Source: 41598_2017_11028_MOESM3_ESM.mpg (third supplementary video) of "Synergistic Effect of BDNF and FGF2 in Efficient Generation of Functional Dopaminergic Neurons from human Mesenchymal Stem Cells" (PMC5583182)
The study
The authors culture human mesenchymal stem cells from bone marrow, adipose tissue and dental pulp in neuronal induction medium (with EGF and FGF2) for 12 days, with or without BDNF (50 ng/ml) added on day 9, and compare morphology, marker expression and calcium responses with uninduced cells.

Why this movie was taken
It is one of nine calcium recordings (three tissue sources, three conditions). By its caption it shows bone-marrow cells induced with FGF2 plus BDNF; no label in the frames confirms this. Cells were loaded with the calcium dye Fura red AM (10 µM) and imaged on a confocal microscope at 488 and 457 nm for 3 min; the ratio of the two signals was used to follow calcium. Baseline was recorded first, then 50 mM KCl was added to depolarise the cells. A single panel shows colour (mainly green) over a grey image of the cells; the paper does not say which channel is green. No clock or scale bar; the moment of KCl addition is not marked.

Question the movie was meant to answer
Does the calcium dye signal in these cells change over the recording in which KCl is added, and if so, when and in which cells?

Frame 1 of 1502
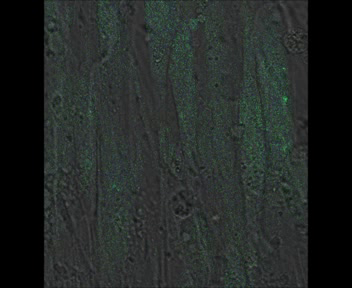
These are human mesenchymal stem cells, by the caption from bone marrow and pushed toward a neuronal fate with FGF2 and BDNF. At rest, such cells keep cytosolic calcium near 100 nM by pumping it out or into the endoplasmic reticulum. KCl will collapse the potassium gradient that holds the membrane negative. If induction has given the cells working voltage-gated calcium channels, depolarisation should open them and let calcium in, perhaps amplified by store release. Fura red dims with calcium when excited at 488 nm and changes little or oppositely near 457 nm, so without knowing which channel is displayed, neither brightening nor dimming can yet be read as a rise.

The cells now lie as long, flat, parallel straps packed side by side, still more fibroblast-like than neuronal, with no clear compact somata or branching neurites. The opening frame presumably samples baseline. Dye signal fills some cells diffusely, while neighbours are nearly blank; this probably reflects unequal loading, de-esterification or thickness as much as resting calcium. A few bright spots along one cell's margin may be dye trapped in organelles. Two rounded, granular bodies carry little dye and are probably detached or dying cells. A response must therefore be judged against each cell's own starting level.

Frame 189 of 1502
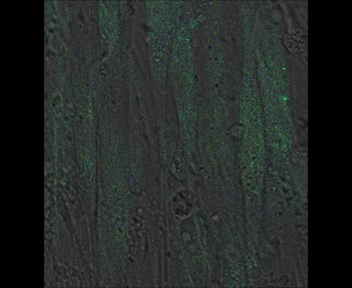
The cells are holding cytosolic calcium steady, as far as this dye can show: pumps and leaks look balanced, and no cell brightens or dims beyond the grainy flicker between frames. The well-loaded straps stay well loaded, their pale neighbours stay pale, and no wave passes from cell to cell. If the 1502 frames span the 3 min recording, this covers about 20 s, probably still baseline, although KCl could have been added without a visible response.

In other work, undifferentiated human mesenchymal stem cells often show spontaneous calcium oscillations, driven by store release through IP3 receptors and lasting tens of seconds or more. None appears here, but the interval is short and a small rise could be lost in such a dim signal. The bright spots along one cell's margin persist in place, which favours dye held in organelles over local calcium puffs, since puffs fade within about a second.

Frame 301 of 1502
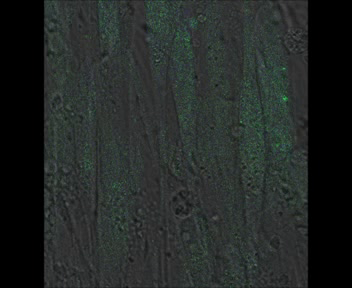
The cells still hold cytosolic calcium near rest: across about 13 more seconds (if the frames span 3 min), no strap steps up or down beyond frame-to-frame flicker, and no neighbours change together. That matters because KCl would depolarise every cell it reaches, and voltage-gated channels open within milliseconds, so a response should appear within seconds of the solution arriving, in many cells at nearly the same time. Its absence fits baseline before KCl, but also cells with too few channels, or a rise too small for this dim signal. Slow spontaneous oscillations are not evident either, although about 36 s in total could miss long-period ones.

The main bright spot at the cell margin keeps its size, and a fainter spot at the edge of the adjacent cell, beside a rounded body, stays in place. Such long-lived, fixed points are more likely dye-filled vesicles than calcium release.

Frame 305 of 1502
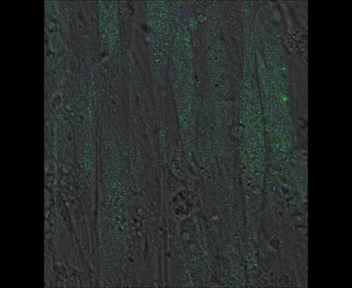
The cells cannot be judged for a response over these four frames, because they repeat one confocal scan rather than sampling new moments. New scans arrive only about every eight frames, close to once per second if the movie spans 3 min, so the small change in grain here is not cell activity. The well-loaded straps therefore stay well loaded and their pale neighbours pale simply because the same instant is being shown.

That scan rate limits what any later note can say: depolarisation would open voltage-gated channels within milliseconds, so even a fast calcium entry would show only as a step between one scan and the next. This single scan matches the preceding ones, so the cells are still at their baseline. The bright marginal spot and the fainter one beside the rounded body lie where they were, as expected of dye held in organelles.

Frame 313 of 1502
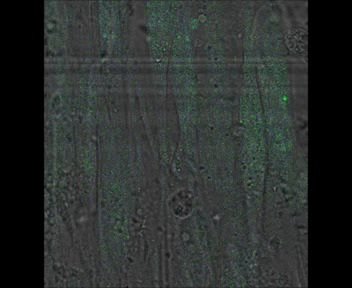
The cells have probably just met the KCl solution, or at least a disturbance of their bath. From about frame 306, about 37 s in if the movie spans 3 min, bands cross cells and empty areas alike over two successive scans, as expected when pipetting shakes the light path during a line scan. The transmitted light is then about a fifth brighter everywhere, which a change in fluid level or meniscus could produce. The earlier quiet stretch was therefore probably true baseline.

High KCl should depolarise the cells as soon as it mixes in, but no calcium response is visible within this first second or so. The central strap and its neighbours look paler only because the grey image behind them is brighter: their dye signal itself stays within a few per cent of baseline, as does that of the well-loaded pair beside the bright marginal spot. Either the solution has not reached the cells yet, or their calcium entry is too slow or too small to show in one or two scans.

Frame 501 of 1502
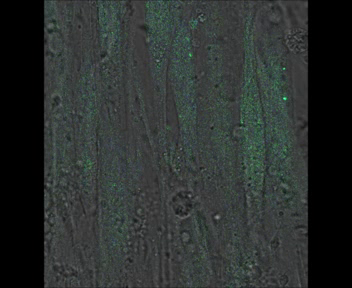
The cells first hold steady for about 6 s after the bath disturbance, then shift together. From about 43 s (if the movie spans 3 min) the stronger dye signal falls while a weaker second signal, probably the other excitation, rises, in nearly every dye-bearing cell. By about 50 s the first is roughly 6% down, the second 11% up, and the balance between them about 16% below baseline. If the stronger signal is the 488 nm one, this is the direction of a calcium rise in Fura red. It builds over several scans, too slowly for channel opening itself, but possibly at the pace of KCl mixing in or of store release. The rival reading is refocusing: if the two excitations focus at slightly different depths, a moving focal plane could also separate them briefly.

Focus is clearly moving too. The inner strap of the well-loaded pair starts brightening in both signals at about 51 s and is about a third above baseline by 60 s, while diffuse signal beyond the pair's upper end fades. A second marginal point strengthens and another appears on the central strap, probably dye-filled vesicles entering focus.

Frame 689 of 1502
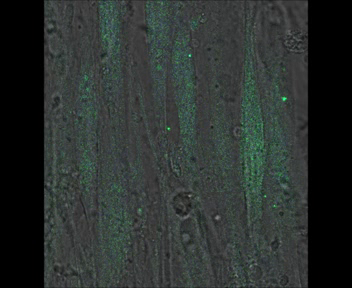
The cells now lose most of that shift in balance: over these roughly 22 s (to about 83 s, if the movie spans 3 min), the two dye signals return to within about 5% of their starting ratio in most of the well-loaded straps. A transient calcium rise being pumped out would do this; so would a focal plane settling.

Meanwhile several straps brighten in both signals together. The inner strap of the well-loaded pair climbs steadily, fastest before about 75 s, to roughly twice its baseline, and the central strap, the compact strap on the far side and other well-loaded cells gain 60 to 90% over baseline. Its outer neighbour instead becomes fainter along its upper part while its lower part brightens. Calcium should push the two excitations apart, so gain or loss in both means more or less dye in the optical section. A moving focal plane explains that best: edges sharpen, and fine lengthwise streaks appear in the inner strap, probably actin bundles or elongated organelles that exclude dye. Bright points sharpen beside the central strap and appear near the pair's lower end, while the outer cell's upper point fades, as expected of dye-filled vesicles at different depths.

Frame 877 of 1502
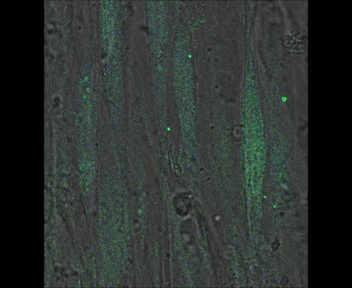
The cells show no new shared shift through these roughly 22 s (to about 105 s, if the movie spans 3 min): the balance between the two dye signals holds near its starting value, so nothing suggests calcium rising again. The inner strap of the well-loaded pair has nearly stopped gaining and stays high without decay. KCl left in the bath can hold calcium raised through slowly inactivating L-type channels, but that should hold the two signals apart, and here they stay in proportion.

Slow focal drift still fits better. The outer neighbour's upper part fades further, and so do the inner strap's upper tip and the diffuse signal between straps, while the strap on the opposite side of the field shows more distinct granules toward both ends, probably dye in organelles. The large marginal spot, compact before, opens into a small ring or cluster by the last frames. That strengthens the case for a dye-holding vesicle, or several packed together, rather than a calcium release site.

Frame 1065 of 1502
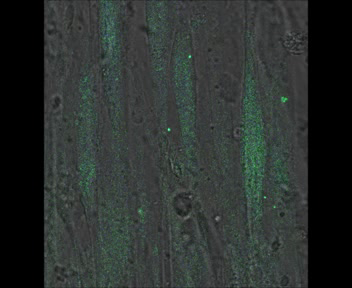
The cells hold steady through another 22 s or so (to about 128 s, if the movie spans 3 min), with no shared calcium step and no wave passing between neighbours. The inner strap of the well-loaded pair keeps its high signal, neither climbing further nor recovering. The brief shift in balance after the bath disturbance does not return, so KCl left in the bath is not driving repeated or sustained calcium entry that this display can show.

The faint diffuse signal between the central and inner straps thins by the end, dye recedes from the upper ends of both straps, and granules in the strap on the far side of the field become less distinct at its upper end. Slow focal drift explains this better than calcium, since both dye signals fade together; general bleaching is unlikely, because the inner strap's body does not fade with them.

The large marginal spot now separates into a cluster of three or four points that stay together, so it is probably a group of dye-filled vesicles rather than a single ring-shaped one.

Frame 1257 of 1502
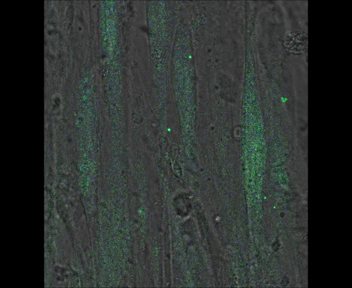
The cells still keep cytosolic calcium steady through about 23 more seconds (to roughly 151 s, if the movie spans 3 min), with no shared step and no wave between neighbours. The inner strap of the well-loaded pair holds its plateau, and small differences along the central strap's lower end stay within flicker or slow focal drift. If the weaker second dye signal is the other excitation, a calcium rise should shift the balance between the two; no strap shows a lasting shift over this interval.

The straps also keep their outlines, without retracting or blebbing. A large, sustained calcium rise would probably activate myosin and pull such cells inward, so this weakly supports resting calcium, although a modest rise could leave shape unchanged. The marginal cluster holds as three or so points, as expected of dye-filled vesicles.

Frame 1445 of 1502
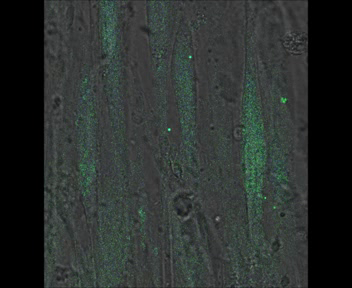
The cells still show no further shared calcium response through about 22 more seconds (to roughly 173 s, if the movie spans 3 min). The inner strap of the well-loaded pair stays on its plateau, the small differences in the other straps come and go, and the two dye signals stay in proportion. If the bath disturbance was KCl arriving, the only shared change in balance since then was the brief one seconds after it. A lasting calcium rise is therefore unlikely. In other work only about 10 to 15% of human marrow mesenchymal cells carry L-type calcium current (PMC3420091), so uninduced cells would be expected to respond sparsely; whether induction has added channels cannot be read here.

The straps keep their dye and outlines, so membrane rupture or gross dye loss is unlikely to hide a response, and the stable signal speaks against heavy bleaching. Still, no ionophore or other positive control is evident to show how large a change the dye would report. The marginal cluster persists, as expected of dye-filled vesicles.

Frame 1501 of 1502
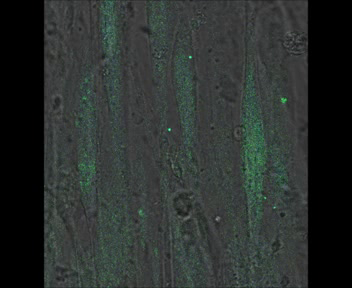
The cells end the recording on the plateau they have held since about 100 s (if the movie spans 3 min). Over these last 7 s or so, the inner strap of the well-loaded pair keeps its level, and the slightly weaker grain in several straps in the final frame is no larger than earlier flicker.

Two changes outlast flicker across the movie. Seconds after the bath disturbance, the two dye signals briefly moved apart in nearly all loaded cells, the direction of a calcium rise if the stronger is the 488 nm signal, then came back together. From about 50 s the compact straps slowly gained both signals, the inner one to about twice baseline, while the outer neighbour's upper part and the diffuse signal between straps lost about half. That second change is probably focus, since calcium should drive the two excitations apart. The cells may therefore have had a small, transient calcium rise, but not a large or sustained one. It remains a guess, because KCl delivery is unmarked, the colour assignment is not given, and focus was moving at the same time.

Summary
Resting cells keep cytosolic calcium low with pumps and stores. High KCl depolarises them and raises calcium if they have enough voltage-gated channels. These mesenchymal cells, by caption from bone marrow and induced with FGF2 plus BDNF, lie as parallel straps without obvious neurites. Times assume the frames span 3 min, which fits about one new scan per second.

From 0 to 37 s, dye signal was steady. At about 37 s (frame 306) bands crossed cells and empty areas alike and the transmitted light became brighter for the rest of the movie, probably solution being added. Dye signal held for about 6 s more. From about 43 s the stronger signal fell and the weaker one rose in nearly all loaded cells; their ratio was about 16% below baseline near 50 s and had largely recovered in most well-loaded straps by about 75 s. From about 50 to 90 s the compact straps gained both signals, the inner strap of the well-loaded pair to about twice baseline, while its outer neighbour's upper part and diffuse signal between straps faded. After about 110 s most dye signals changed little, apart from slow fading at some upper ends. Altered focus fits these later, mixed changes best.

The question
The dye signal does change. The change most like calcium is the early one, about 43 to 60 s, beginning about 6 s after the bath disturbance and shared by almost every dye-bearing region: the two signals move in opposite directions, as Fura red does when calcium rises, if the stronger is the 488 nm signal. In other work the ratio of the rising to the falling Fura red signal corrects for loading, focus and bleaching (PMC4383592). Here, though, focus was moving too, and a depth offset between the excitations could mimic part of the shift. The larger later gains, in the inner, central, far-side and other compact straps, occur in both signals and so report dye in the optical section rather than calcium.

The movie answers partly: it allows a small, shared, transient rise and argues against a large or sustained one in this display. It cannot prove a KCl response, because KCl delivery is unmarked, the colours are not assigned, and no positive control is shown. Weaker dips in the ratio also follow the bath disturbance in the companion recordings of uninduced (noisily) and FGF2-only bone-marrow cells, so the shift is not clearly a product of induction with BDNF.

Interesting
1. The opposite shift begins seconds after the bath disturbance and is seen across cells. Slow mixing of KCl, store release triggered by fluid movement, or a depth offset between the two excitations could each explain it. Low to moderate confidence in calcium. Adding equal-osmolarity NaCl, then KCl with nifedipine, while holding focus automatically, would separate them.

2. Compact straps gain both signals while flatter, diffuse cells fade. The culture may contain overlapping layers, with thicker cells above thin ones, so refocusing selects different cells. Moderately sure. Z-stacks with a membrane dye, before and after adding control solution, would test it.

3. Bright points persist for over a minute, and the large marginal one resolves into a cluster of several (by frame 1065). They are probably dye-filled vesicles, perhaps lysosomes, which would bias whole-cell ratios. Moderately sure of trapped dye, unsure of the organelle. Co-staining with LysoTracker and a mitochondrial dye would test it.

4. Dye signal recedes from the upper tips of the inner and central straps, mostly between frames 689 and 1065, while cell borders seem to remain. Focal drift or tilt is likeliest; slow contraction of the cytoplasm after depolarisation is a low-confidence alternative. Volume imaging with a calcium-insensitive cytosolic dye, with KCl, equal-osmolarity NaCl or a ROCK inhibitor, would separate them.

